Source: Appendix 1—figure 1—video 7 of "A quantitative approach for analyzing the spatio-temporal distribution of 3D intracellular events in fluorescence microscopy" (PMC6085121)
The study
The authors developed software that measures where labelled membranes lie and move within cells, and compares cells of different shapes. They applied it to Rab6 and Rab11 membranes in cells left unconstrained or spread on disk- or crossbow-shaped fibronectin micro-patterns.

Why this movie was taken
It is an example from the Rab11 dataset, with a human RPE1 cell on a crossbow pattern given Latrunculin A (final 3 µM), which inhibits actin polymerization. Bright signal is fluorescent Rab11, a marker of recycling membranes (the text says mCherry-Rab11, the methods Rab11a-GFP), imaged by TIRF near the cell surface. Single grey panel; no clock or scale bar visible in the frames supplied. Frame interval and time relative to drug addition are not stated. The match rests on the file number and the cell outline; the untreated crossbow cell (video 4) cannot be fully excluded.

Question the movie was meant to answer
How are Rab11 membranes distributed, and how do they move, near the surface of a crossbow-shaped cell exposed to Latrunculin A?

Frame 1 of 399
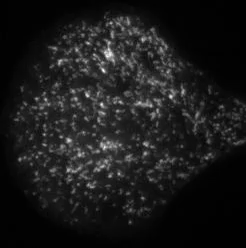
This human RPE1 cell is holding a dense, dispersed pool of Rab11 recycling membranes close to its adherent surface. Rab11 is a small GTPase that, in its GTP-bound form, recruits effectors and motors to recycling endosomes. From other work, these carriers return internalised receptors and lipids to the plasma membrane, travelling mainly on microtubules with kinesin and dynein. Near the cortex, myosin Vb, linked through Rab11-FIP2, can move or tether them on actin. Latrunculin A sequesters actin monomers, so filaments shrink as they turn over; the experiment asks how Rab11 membranes are arranged and move when that actin support is weakened.

The cell still has a broad, rounded front and a tapering tail, so it keeps the crossbow's polarity, probably through remaining adhesion and microtubules. Rab11 marks many separate puncta, some short tubule-like or linear elements, and a few brighter clusters that may be endosomes packed together. They extend into the tail but thin out before the curved front edge, leaving a dim rim. The gaps among them could be areas without carriers or places where membranes lie beyond TIRF's shallow reach. One frame cannot show motion, nor, without an untreated cell, which features the drug caused.

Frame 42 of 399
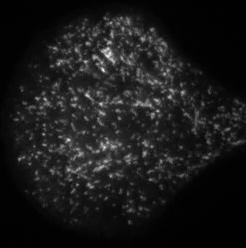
Most Rab11 membranes stay almost in place over these 41 frames, while a subset is drawn out or rearranged into short lines. The same bright clusters, tail puncta and gaps persist, so much of the pool is probably tethered or confined near the membrane. Fast carriers could still cross unseen between the sampled frames.

Near the cell's middle, a compact spot gains a tapered extension by about the halfway point and keeps it. Beside the brightest cluster, puncta gradually resolve into slanted streaks, and the cluster itself lengthens the same way. At the tail's base, a branched group becomes a straighter line, and more membranes trace the concave tail edge. Motors pulling membrane along microtubules could produce this, and weakened actin could favour it: in other cells, losing actin-dependent scission lets endosomes tubulate. Puncta lining up closely would look similar. The cell outline holds, so no gross retraction accompanies the change, and without an untreated cell it cannot be assigned to the drug.

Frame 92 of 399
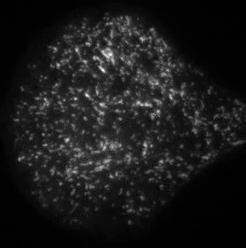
Rab11 membranes keep forming and losing thin linear shapes while most of the pool stays near its earlier positions. The mid-cell spot, whose tapered stalk had persisted, gains a finer strand toward the puncta beyond its tip. The strand brightens from about frame 74, runs unbroken at frames 84–88, and is more beaded but still present at frame 92. This fits a tubule drawn out along a microtubule, with the beading a local thinning or a change of depth in the TIRF layer; puncta lining up along the same track could look similar.

Other lines turn over. The straight element at the tail's base breaks up early into irregular puncta, and the line along the concave edge becomes more punctate, while a thin link appears between two puncta on the front side of the brightest cluster. Tubulation is therefore not general: one strand lengthens while others break up, so scission or retraction may still operate. The stable clusters and cell outline suggest anchoring persists, probably not solely through dynamic actin if the drug is acting.

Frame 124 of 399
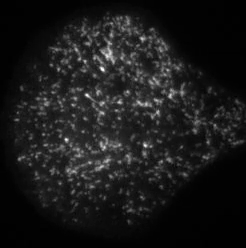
The mid-cell Rab11 compartment keeps its strand while a carrier elsewhere travels outward. The strand is bowed toward the puncta below at frames 97–112; by frame 124 the stalk runs straight from the bright spot to a punctum in the row, and the bowed part remains as a side branch. A slack tubule coming under motor pull, or a second tubule on the same endosome, could look like this, though puncta joining the line could too.

Between about frames 92 and 118, Rab11 membrane slides from beside the main cluster toward the nearby cell edge, covering nearly a tenth of the cell's width on a nearly straight path. A punctum near the front makes a shorter run toward the front edge at frames 96–106. Such directed runs probably follow microtubules, so outward transport goes on beside the confined pool.

Other membranes condense: the bright streak beside the main cluster shortens into a compact spot. The ring-like main cluster becomes more branched, with an arm toward the nearby cell edge. Most puncta and the cell outline hold, and the dependence of either behaviour on actin is untested here.

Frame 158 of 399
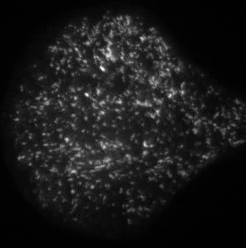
The mid-cell Rab11 compartment keeps its proximal tubule but loses the distal reach. The stalk beside the bright spot persists throughout and is thinner by frame 158, while the membrane beyond it breaks into separate puncta early in the interval. Such a stable base with a changeable tip would fit a tubule held along a microtubule that loses membrane at its end by scission or recoil, although puncta that had merely lined up could also drift apart. The straightening I attributed to motor pull was therefore not followed by sustained elongation.

On the side away from the main cluster, a punctum travels toward the outer edge between about frames 128 and 150, roughly a twentieth of the cell's width, and fades at the end of its run. It is another directed, outward carrier in a pool that is otherwise confined.

Other linear membranes shorten or fragment: the long slanted rows on that side become more broken, and the main cluster narrows to a wavy line. By contrast, a compact spot toward the tail lengthens beside a neighbouring punctum, giving an L shape by about frame 141. Individual compartments thus reshape independently while the cell outline holds.

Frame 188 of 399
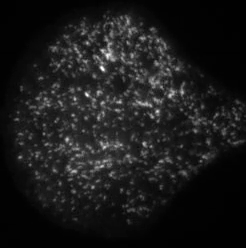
A Rab11 carrier makes a long directed run to the front of the cell. It leaves beside a stationary punctum at about frame 164, moves nearly straight toward the front edge, and stops near the rim by about frame 182, after roughly a tenth of the cell's width. A straight, one-way path fits kinesin-driven transport along a microtubule, although neither motor nor track is labelled.

The mid-cell spot meanwhile holds its stalk throughout; around frames 186–188 its tip only bends toward the puncta below. A thin curved strand forms among the puncta past the tip from about frame 173, is clearest at frames 178–183 and is breaking up by frame 188. Retraction, scission or loss from the TIRF layer could each explain that.

The L-shaped compartment toward the tail briefly joins its neighbouring punctum into one short bar at about frame 164, then separates from it, with a clear gap by frame 180. The main cluster gains a side arm toward the front by frame 173 and keeps it, while the bright compact spot beside it barely moves. Directed transport therefore coexists with anchored compartments that remodel locally.

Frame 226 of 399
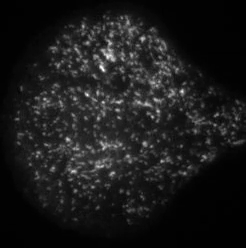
The mid-cell Rab11 compartment keeps its stalk along the same path, and membrane in it seems to shift outward. The gap between the stalk's tip and the neighbouring punctum fills partly by frames 213–226, while the link at the bright spot grows fainter and the middle of the stalk stays bright. Membrane moving along a tubule, or a tubule thinning at its neck, would fit; a tilt of the tubule within the TIRF layer could too. The spot at the base stays put, as expected of an anchored endosome.

On the opposite side of the cell from the main cluster, a small punctum leaves the slanted rows, moves toward the front at about frames 202–210 and joins a brighter compartment by frame 216. Carriers therefore deliver membrane between compartments as well as to the rim, although TIRF cannot show whether the two fused or only touched.

Elsewhere, shapes change in both directions: an elongated compartment near the tail looks rounded by frame 226, while membranes at the tail's base line up toward the tail. The main cluster keeps its arm, and most puncta and the cell outline hold.

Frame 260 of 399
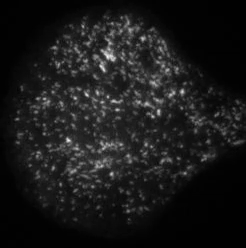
The Rab11 membranes condense in one place, line up in another, and release a carrier toward the edge. On the tail side of the mid-cell row, a loose group of puncta joins into a curved strand by frames 232–237, straightens into a rod around frames 243–249, then shortens to a bar and a compact spot by frame 260. A tubule losing its pull and recoiling into its endosome would fit this order; puncta clustering or fusing would too, since TIRF cannot show whether they share one membrane.

The mid-cell stalk keeps its bright middle, but its link to the spot goes on fading and is weak from about frame 250, as if the neck were thinning. Near the concave edge, short elements align into slanted lines by frame 254, perhaps along shared microtubules.

Two puncta move. One reaches a bright compartment on the side away from the main cluster and merges with its outline at frames 228–236. Farther out on that side, another leaves beside a stationary punctum at about frame 254 and heads for the dim rim, still moving at frame 260. The main cluster and cell outline hold.

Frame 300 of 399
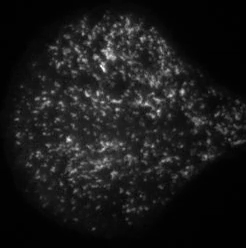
A Rab11 carrier reaches the sparsely occupied rim. The punctum that left its stationary neighbour keeps moving outward on the side away from the main cluster, stops close to the edge at about frame 282 and stays there, after roughly a tenth of the cell's width. Its one-way path probably follows a microtubule; stopping near the membrane would fit capture or docking, although no cortical partner is labelled.

Elsewhere the compartments reshape around fixed positions. The main cluster dims slightly, while the streak beside it narrows into a crisp rod without moving away. Membrane pulled along a microtubule could sharpen this way, though rotation or a small shift in TIRF depth could too.

The mid-cell compartment's link to its stalk, faint at first, strengthens at about frames 284–293, so the two had not fully separated; the spot then lengthens and curves into a hook by frame 300. On the tail side of the row, the compact spot shrinks from about frame 287 and seems to join its neighbours, which grow a branch by frame 300; the earlier condensation was therefore temporary. The cell outline still holds.

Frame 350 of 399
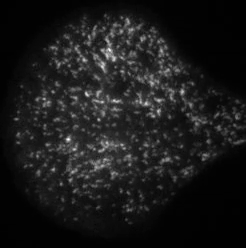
The mid-cell stalk appears to pass from one Rab11 compartment to another. Its link to the bright spot fades from about frame 310 and is lost by about frames 318–326, while the stalk's outer part, bright throughout, turns toward the neighbouring punctum and joins it as a bar. This bar lies end to end with the existing bright one and stays through frame 350. Scission at the stalk's neck, followed by membrane staying on a shared track, would explain the order; a depth shift of the neck and chance alignment cannot be excluded. The source spot remains compact.

Near the main cluster, the crisp rod dims from about frame 317 and loosens into longer, slanted, parallel strands, and the cluster itself becomes more elongated. The line near the concave edge condenses into a clump instead.

The rim punctum stays parked at steady brightness until about frame 340, then fades over roughly eight frames without moving away. Fusion with the plasma membrane or departure into the cell's depth could each remove it; no clear spreading signal marks fusion. The overall distribution and cell outline still hold.

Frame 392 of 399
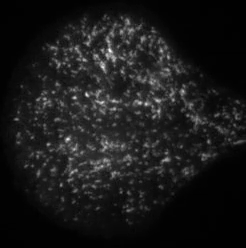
The Rab11 membranes are still exchanging linear and compact forms around largely fixed positions. The main cluster loses its broad, dense core by about frame 371 and narrows to a bright spot with a beaded line toward the nearby cell edge, which stays through frame 392. The slanted strands beside it shorten over the same frames into a compact body with a tapered end. Strands recoiling into an anchored compartment could explain that; separate carriers regrouping would look similar.

Along the mid-cell row, the branch loses its side arm by about frame 371 and becomes a line of spots, while the neighbouring bars and the parallel line persist. Their lasting shared axis strengthens the case for a common track, probably microtubules. At the tail's base, a faint ring of Rab11 membrane is visible by frame 392, either a curved tubule or the rim of a larger compartment.

Directed movement continues too: on the side away from the main cluster, a small punctum moves outward and joins a cluster there at about frames 380–386. The cell still keeps its outline, tail and sparse front rim. Anchoring with local remodelling and occasional transport therefore holds to nearly the end of the movie.

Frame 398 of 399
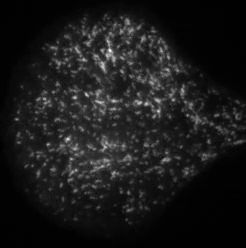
The Rab11 membranes barely change over these last six frames, and that short-term stability is informative. With frames only two apart, nearly every bright compartment can be followed in place, and no carrier makes a clear long run. The pool is therefore mostly confined near the membrane, probably by tethering. The larger remodelling seen earlier builds up over tens of frames, although the unknown frame interval prevents a speed estimate and very fast carriers could still be missed.

Small shape changes continue. The mid-cell spot that once sent out the stalk becomes slimmer and slanted by frame 396 without moving off its site, and the main cluster's spot opens into a short fork on its inner side. Slight membrane stretching or a depth shift within the TIRF layer could explain either. The end-to-end bars and the parallel line hold their axis, consistent with a shared track. The cell keeps its outline, but the part Latrunculin A plays remains untested here.

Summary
Rab11 marks recycling membranes, which in other cells carry cargo to the surface on microtubules and can be moved or tethered on cortical actin by myosin Vb. Here the RPE1 cell keeps a dense, dispersed Rab11 pool near its adherent surface, reaching into the tail and thinning before the curved front (frames 1–398). Most compartments stay near their starting sites, so the pool is probably tethered or confined.

A minority of carriers make directed runs, mostly outward: beside the main cluster (92–118), to the front rim (164–182) and to the rim on the opposite side (254–282), where the punctum parks until about frame 340 and then fades. Other puncta join larger compartments (202–216, 228–236).

Membranes also exchange compact and linear shapes. A mid-cell spot gains a tapered stalk by about frame 20 and extends it (74–124). The stalk then persists, thins at its neck (206–270), briefly strengthens there (284–293), and separates by about frame 326 as its outer part joins the neighbouring row. Motor pull along microtubules, opposed by recoil or scission, could explain this, but neither motors nor tracks are labelled. The cell outline holds throughout.

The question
The movie answers this largely for this one cell. Distribution is clear: separate puncta, short lines and clusters fill most of the imaged surface and the tail, are somewhat denser on the main cluster's side, and leave a sparse front rim (frames 1, 226, 398). Motion is mostly confined, with occasional straight runs: about 25 could be separated from the pool, against about one expected by chance, and 17 ended nearer the cell edge while 6 ended farther from it. Each image is shown twice, so there are about 200 distinct images; the unknown interval rules out speeds, and faster carriers could be missed.

The drug's effect remains unresolved. The file numbered as the untreated crossbow cell shows a different cell with a bright central pool that is absent here, but the probable treated disk cell also has a central pool, so its absence here cannot simply be assigned to the drug; illumination depth may differ. In other cells, Latrunculin A nearly doubled the share of myosin-Vb particles moving rapidly (PMC2533098), which this single cell cannot test. The video's identity rests on file numbers.

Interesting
1. The mid-cell stalk outlives many other lines, loses its neck and becomes part of another compartment's row (frames 206–326). This could be slow scission, perhaps delayed if branched actin is weak; moderately sure of the order, less of membrane continuity. Photobleach the stalk before separation, and image an actin marker and microtubules with and without drug.

2. Most long runs go outward, and one carrier parks near the rim before fading in place (frames 254–348). This could be delivery followed by fusion; sure of the run, unsure of the ending, because no clear spread is seen. Use a pH-sensitive recycling cargo, and compare run direction with and without Latrunculin A at a known frame rate.

3. Linear membranes share local orientations: slanted beside the main cluster, but closer to the front–tail axis along the mid-cell row and in the rows on the opposite side (frames 124, 398). Regional microtubule order could set this; fairly sure of the pattern, less of the cause. Measure orientation against labelled microtubules in many cells, with and without drug.

